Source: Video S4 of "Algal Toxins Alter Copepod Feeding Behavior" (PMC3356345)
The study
The authors place groups of twenty wild female copepods, Acartia tonsa, in a small transparent container of seawater and film them swimming freely without prey or with different algal diets: a nutritional cryptophyte (Storeatula major), toxic and non-toxic strains of the dinoflagellates Karenia brevis and Karlodinium veneficum, and mixtures. They classify and time feeding appendage beating, hopping and escape reactions.

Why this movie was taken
It is a close view of one copepod in the presence of toxic dinoflagellate cells; the text cites it for toxic K. brevis. Whether the diet was K. brevis alone or a mixture is not stated. It is label-free in-line digital holography with a red laser (632.8 nm), reconstructed by computer; no stains or colour markers. Single panel, no printed clock or scale bar. Recording was at 250 frames per second (4 ms per frame if none were skipped). Magnification is not stated for this file; close-up recordings in the study used 4.1 µm per pixel. The feeding appendages include the 2nd antennae, maxillae, mandibular palps and maxillipeds.

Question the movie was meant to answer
How do the copepod and its feeding appendages behave when a toxic dinoflagellate cell is close by, and what happens to the cell?

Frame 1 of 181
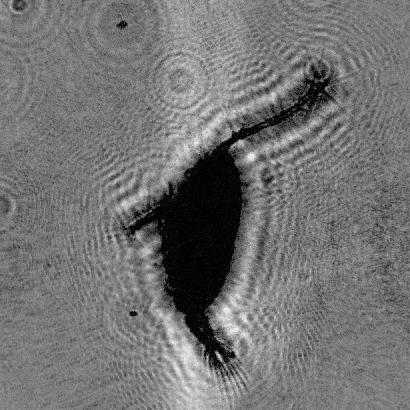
A female *Acartia tonsa* hangs head-up in the water with her antennules held out to either side of the head, a listening posture; in copepod escape jumps these are usually swept back against the body. The antennules carry mechanosensory and chemosensory setae that detect water disturbance and scent. Behind the head, the opaque prosome holds the gut, muscles and ovary, and the narrow urosome ends in a fan of caudal setae.

*Acartia* is known to alternate between sinking quietly and beating its 2nd antennae, mandibular palps, maxillae and maxillipeds in bouts. The beating draws water and algae toward the mouth, where cells can be tasted, captured or rejected. The swimming legs power hops and escapes. The experiment asks whether a nearby toxic dinoflagellate changes this routine, and whether the cell is eaten, pushed away or ignored.

At this instant no feeding appendages clearly fan out beyond the body outline. They may be folded, or hidden by the silhouette, so one frame cannot show whether they are beating. A small compact particle beside the rear of the body, and another ahead of the animal, are probably algal cells; their identity is unconfirmed. Neither is touching her, and the ringed objects lie at other depths.

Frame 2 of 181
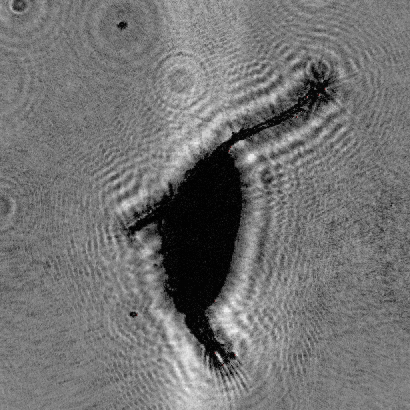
The copepod stays still over this single step, about 4 ms if no frames were skipped. Her body outline, spread antennae and tail fan all hold their places, so neither a hop nor an escape has begun. In other work, a copepod escape stroke takes only a few milliseconds and would shift the whole body noticeably even in so short a time, so the swimming-leg muscles are evidently not firing a power stroke here.

Feeding is harder to judge. Copepod feeding limbs typically beat at tens of cycles per second, so one step could cover a good part of a beat, yet no limb visibly sweeps past the body edge. That fits a pause, but limbs moving within the opaque silhouette would be missed. The probable algal cell beside her rear keeps almost the same distance and is not visibly drawn toward her mouth, though 4 ms is too short to rule out a weak feeding current.

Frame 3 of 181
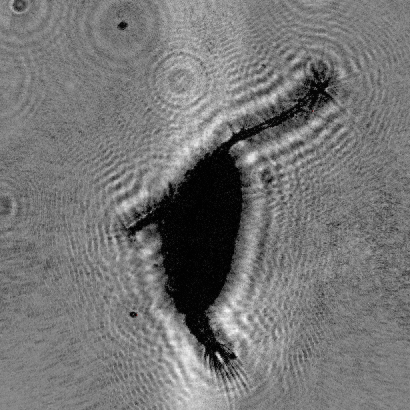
The copepod remains quiet for a second step, now about 8 ms in all if no frames were skipped. Her prosome, antennae and caudal setae move together by only a few micrometres toward her tail, too slowly for a hop or escape, and no feeding limb visibly breaks her outline. Such a drift would fit slow passive sinking between bouts, though two steps are too few to be sure. Two steps without a limb stroke strengthen the case for a pause in feeding a little, but part of a beat could still be hidden within her silhouette.

A faint, ringed particle just beside her head, possibly another algal cell lying out of the focal plane, shows no clear movement of its own. A strong feeding current should carry a cell this close to the head, so this hints that little water is being drawn past there, unless it lies well in front of or behind her. The probable cell near her rear is likewise neither pulled in nor pushed away. Nothing yet shows that she has detected either one.

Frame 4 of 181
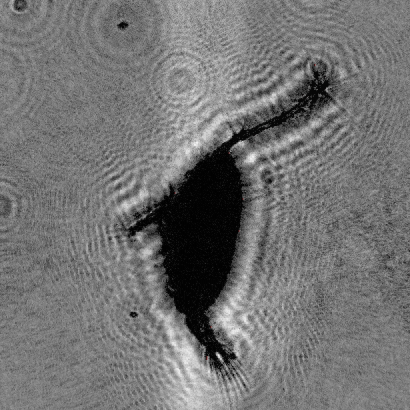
The copepod is still not feeding through a third step, about 12 ms in all if no frames were skipped. Her prosome, spread antennae and tail fan continue to slip together toward the tail, by about a micrometre or two per frame if the study's close-up scale applies. That is far too slow for a hop or escape stroke and is probably passive sinking, as copepods are usually denser than seawater. No feeding limb shows beyond her outline. Because typical feeding beats last only a few tens of milliseconds, this stillness of the limbs now covers a meaningful part of one beat and leans a little further toward a pause. Small limb movements in front of or behind her opaque body would still be hidden.

The faint particle beside her head is displaced too little to separate from fringe flicker, and the probable cell near her rear is not drawn toward her mouth. Neither gives evidence of a feeding current or of capture or rejection. She may be resting between bouts or sensing passively, but nothing yet ties the pause to toxin or to either particle.

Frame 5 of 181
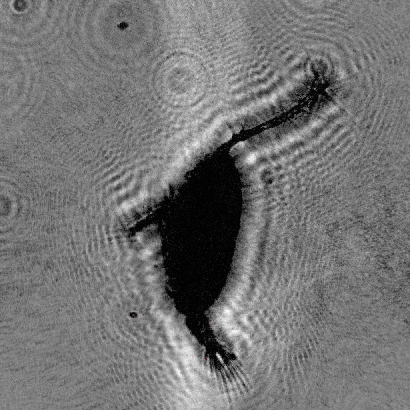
The copepod continues her quiet phase through a fourth step, about 16 ms in all if no frames were skipped, and is probably sinking slowly tail-first. Her prosome, outstretched antennae and caudal setae have slipped together toward the tail at roughly 0.4 mm per second if the study's 4.1 µm pixels apply. Modelled small copepods sink freely at about 0.5–0.6 mm per second (PMC10336373), so weight alone could explain it. No feeding limb emerges past her outline, and there is no hop or escape.

The probable cells near her rear and ahead of her drift the same way a little more slowly, at about 0.2–0.3 mm per second, so part of the motion may be shared by the water around them. Dinoflagellates typically swim at roughly 0.1–0.3 mm per second, so their own swimming could also account for it. Neither is being carried by a strong feeding current. Whether she has sensed any of them remains unknown.

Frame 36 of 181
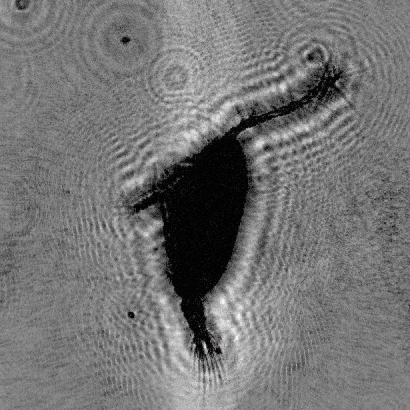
The copepod has left her quiet phase and is now beating her feeding limbs. The first stroke came early, about 24–28 ms into the movie, when setose appendages fanned out from the ventral side of the head. They have opened and folded back just under every four frames since, about 65 beats per second if none were skipped; copepod limbs elsewhere beat at 30–70 Hz (PMC6882890). This frame catches them nearly folded. The silhouette cannot separate 2nd antennae from palps or maxillae.

Partway through the bout, at about 108–132 ms, she flicked her urosome. It swung ventrally by some 25° within two or three frames and came most of the way back, while the limbs opened unusually wide. The cell beside her rear was jolted about 15 µm and then recovered, so the flick pushed water, yet her body was hardly displaced. With antennae still spread, it was not an escape; it may have been grooming or a steering movement. The cell ahead moved smoothly through it, so this was a real movement and not a gap in the recording.

Otherwise she has risen slightly headward, probably on limb thrust. The cell ahead has moved toward her, as expected if a feeding current draws water from in front, though its own swimming may contribute. The faint particle beside her head is no longer distinguishable. No capture or rejection is visible, and what triggered the beating is unclear.

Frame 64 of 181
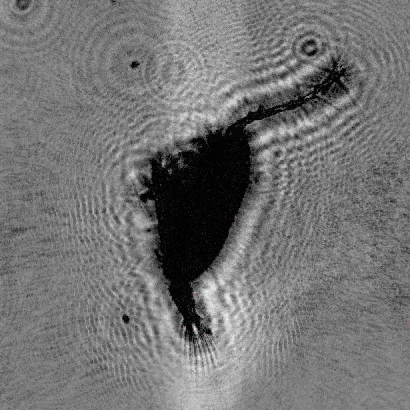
The copepod keeps up her feeding bout, and the water she drives now clearly carries a probable algal cell toward her mouthparts. The limbs still flare forward and fold back ventrally just under once every four frames, a rhythm little changed over some 112 ms. The cell ahead has closed part of the gap and steadily speeds up, from about 0.7 to 1.3 mm per second at the study's close-up scale, as expected where a feeding current strengthens near the limbs. That is too fast for a typical dinoflagellate's own swimming, so the current is probably doing most of the work.

Her body has crept forward and pitched by about 9°, with the tail end swinging ventrally while the antennae stay spread, probably from limb thrust and not a hop. The cell beside her rear has drifted only slightly, so suction there is weak. Nothing has touched the limbs yet, and she shows no visible avoidance, so neither detection nor a toxin effect can be judged.

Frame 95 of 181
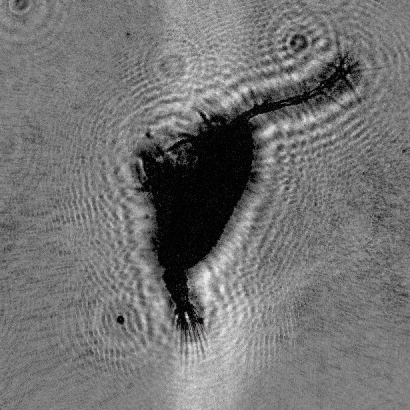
The copepod's current has delivered the probable algal cell to her feeding limbs, and the limbs have caught it. The cell sped up as it came, from a little over 1 to nearly 5 mm per second at the study's close-up scale, and was swept in at about 350 ms as the limbs closed. Since then a compact dark spot of similar size has been swinging out and in with each beat. No such spot stood there in any open stroke before the cell arrived, so it is very probably the cell held on limb setae, and not a limb tip. Nearby particles can also be shaken by the oscillating flow without being touched (PMC6882890), so a grip is inferred.

The beat does not stop or slow after contact, and there is no hop or escape, so she shows no immediate rejection of the cell. A smaller particle farther ahead is also moving toward her at roughly 1.3 mm per second, which supports continued inflow. She has crept forward, probably on limb thrust, with her antennae still spread. The cell near her rear has edged slightly away, so it is not being drawn in. Nothing yet shows a response to toxin.

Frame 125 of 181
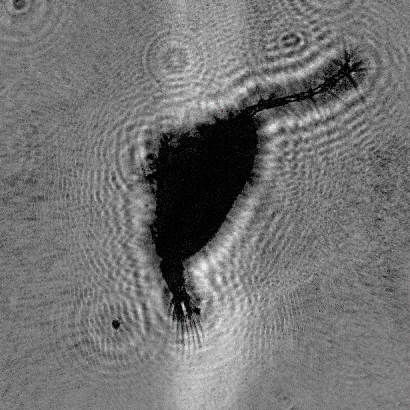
The copepod is sustaining the same feeding bout while apparently handling the captured cell. In each beat over the past 120 ms, the compact spot that appeared when the cell arrived is thrown forward with the opening limbs and swept back ventrally, by about 100 µm in a single frame. It is neither lost nor drawn steadily inward, so the cell is probably held on the setae, being carried, tested or repositioned without visibly being swallowed. Her limbs still beat about every four frames, so contact has not made her stop, slow or flee.

The current keeps running around this catch. The smaller particle ahead has sped up, to roughly 2–4 mm per second at the study's close-up scale, and has closed most of its gap before fading among the fringes next to the limbs. She creeps forward with antennae spread, while the cell beside her rear drifts slightly backward and ventrally, slowly enough for flow or its own swimming. Ingestion, rejection and any toxin effect remain unshown.

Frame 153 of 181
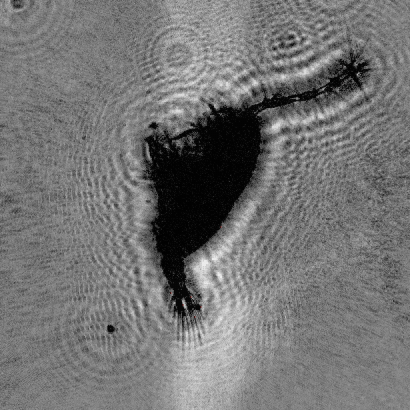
The copepod is still beating about 112 ms later and still has the first cell at her limbs. Her limbs reach forward, sweep ventrally and refold just under every four frames. The compact spot rides out and back with every stroke, in nearly the same place at each full opening. Holding one cell over so many beats, with no pause, hop or escape, fits prolonged handling. It shows neither swallowing nor rejection.

The smaller particle probably fared differently. It had reached the front of the limbs by the start of this interval, and at about 528 ms a speck of similar size left their ventral edge, first at several millimetres per second, then slowing to about 2 as it moved outward. The two are not continuously visible through the limbs, but the timing suggests that the particle was drawn in and passed on, or was rejected, within a beat or two. The outflow can therefore carry away loose particles while the larger cell stays, which supports a real hold on it. The cell beside her rear has drifted a little farther away, outside any inflow. Her body has barely moved, and any toxin effect remains unshown.

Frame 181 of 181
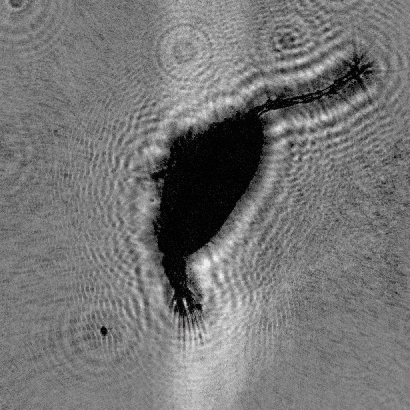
The copepod has ended her feeding bout and gone quiet. Her limbs last opened fully at about 688 ms, swept ventrally and folded by about 700 ms, and they stay folded for the remaining 20 ms, longer than one full beat. The motor drive to the limbs has therefore probably paused, ending a bout of about two-thirds of a second. With the limb thrust gone, her body slips tailward at about 0.8 mm per second at the study's close-up scale, while the cell beside her rear does not follow, so she is probably sinking.

The captured cell was still visible at the last full opening, after some 340 ms and about 22 beats at the limbs. It then swung ventrally with them and disappeared against her body. Nothing is seen leaving afterwards, so it is probably held under the folded limbs or has gone toward the mouth. The short projection with fine setae at the ventral margin has been there since before the beating began, and is probably the other antennule seen nearly end-on.

With no hop or escape and the antennae still spread, this is not a flight response. She may be handling or tasting the cell, reacting to toxin, or simply pausing as *Acartia* normally does. The movie shows neither ingestion nor rejection.

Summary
A copepod's feeding limbs work as a rhythmic pump, drawing water and algae toward the mouth for capture or rejection. Times assume 4 ms per frame and speeds assume the study's 4.1 µm pixels.

- 0–24 ms: This *Acartia tonsa* was not feeding. Her antennae were spread and she slipped slowly tailward, probably sinking.
- 24–350 ms: Her limbs began to fan out and refold at about 65 beats per second. At about 108–132 ms she flicked her urosome ventrally and back, without leaving her place. A probable algal cell ahead moved inward, accelerating to nearly 5 mm per second, and was swept into the limbs at about 350 ms.
- 350–690 ms: Beating continued without a break. A compact spot, absent before the cell arrived, then swung out and in with every beat, about 22 times; it is very probably the cell held on limb setae. A smaller particle was also drawn in, and a similar speck left the ventral side of the limbs at about 528 ms.
- About 700–720 ms: Her limbs stayed folded, the spot vanished against her body, and she slid tailward.

Her antennae stayed spread and no escape occurred. The cell near her rear drifted slowly away throughout the bout.

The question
The movie answers this in large part. The copepod started beating before the cell arrived, drew it in on her current, and very probably caught and kept it at her limbs for about 340 ms without stopping, slowing noticeably or fleeing. She then folded the limbs over it and paused.

The cell's final fate is not shown. Her silhouette hides the mouth, nothing is seen being expelled after the limbs fold, and ingestion is not seen. The particles' identities are unconfirmed, and without a matching non-toxic encounter neither the long handling nor the final pause can be attributed to toxin or taste.

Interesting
1. *She held one cell for about 22 beats.* The smaller particle probably passed through within a beat or two, so the larger one was probably retained actively. Prolonged handling may mean tasting, difficulty in moving the cell to the mouth, or accidental sticking to setae. Fairly sure of the retention, unsure of the reason. Test: compare handling time and outcome for toxic cells, non-toxic cells and beads of the same size.

2. *Her body fell back as beating ended.* She slid tailward at about 0.8 mm per second once the limbs folded, and more slowly before they started. Limb thrust was probably balancing her weight, as in copepods that alternate swimming and sinking (PMC10336373). Moderately sure, as gravity's direction is not stated. Test: track many bout endings with gravity's direction known.

3. *Beating began before the cell arrived.* It was then still more than half a body length from her head. She may have sensed it remotely, or started spontaneously. Low confidence, with one bout. Test: compare bout onset with cell distance, using toxic cells, non-toxic cells, beads and filtered seawater.

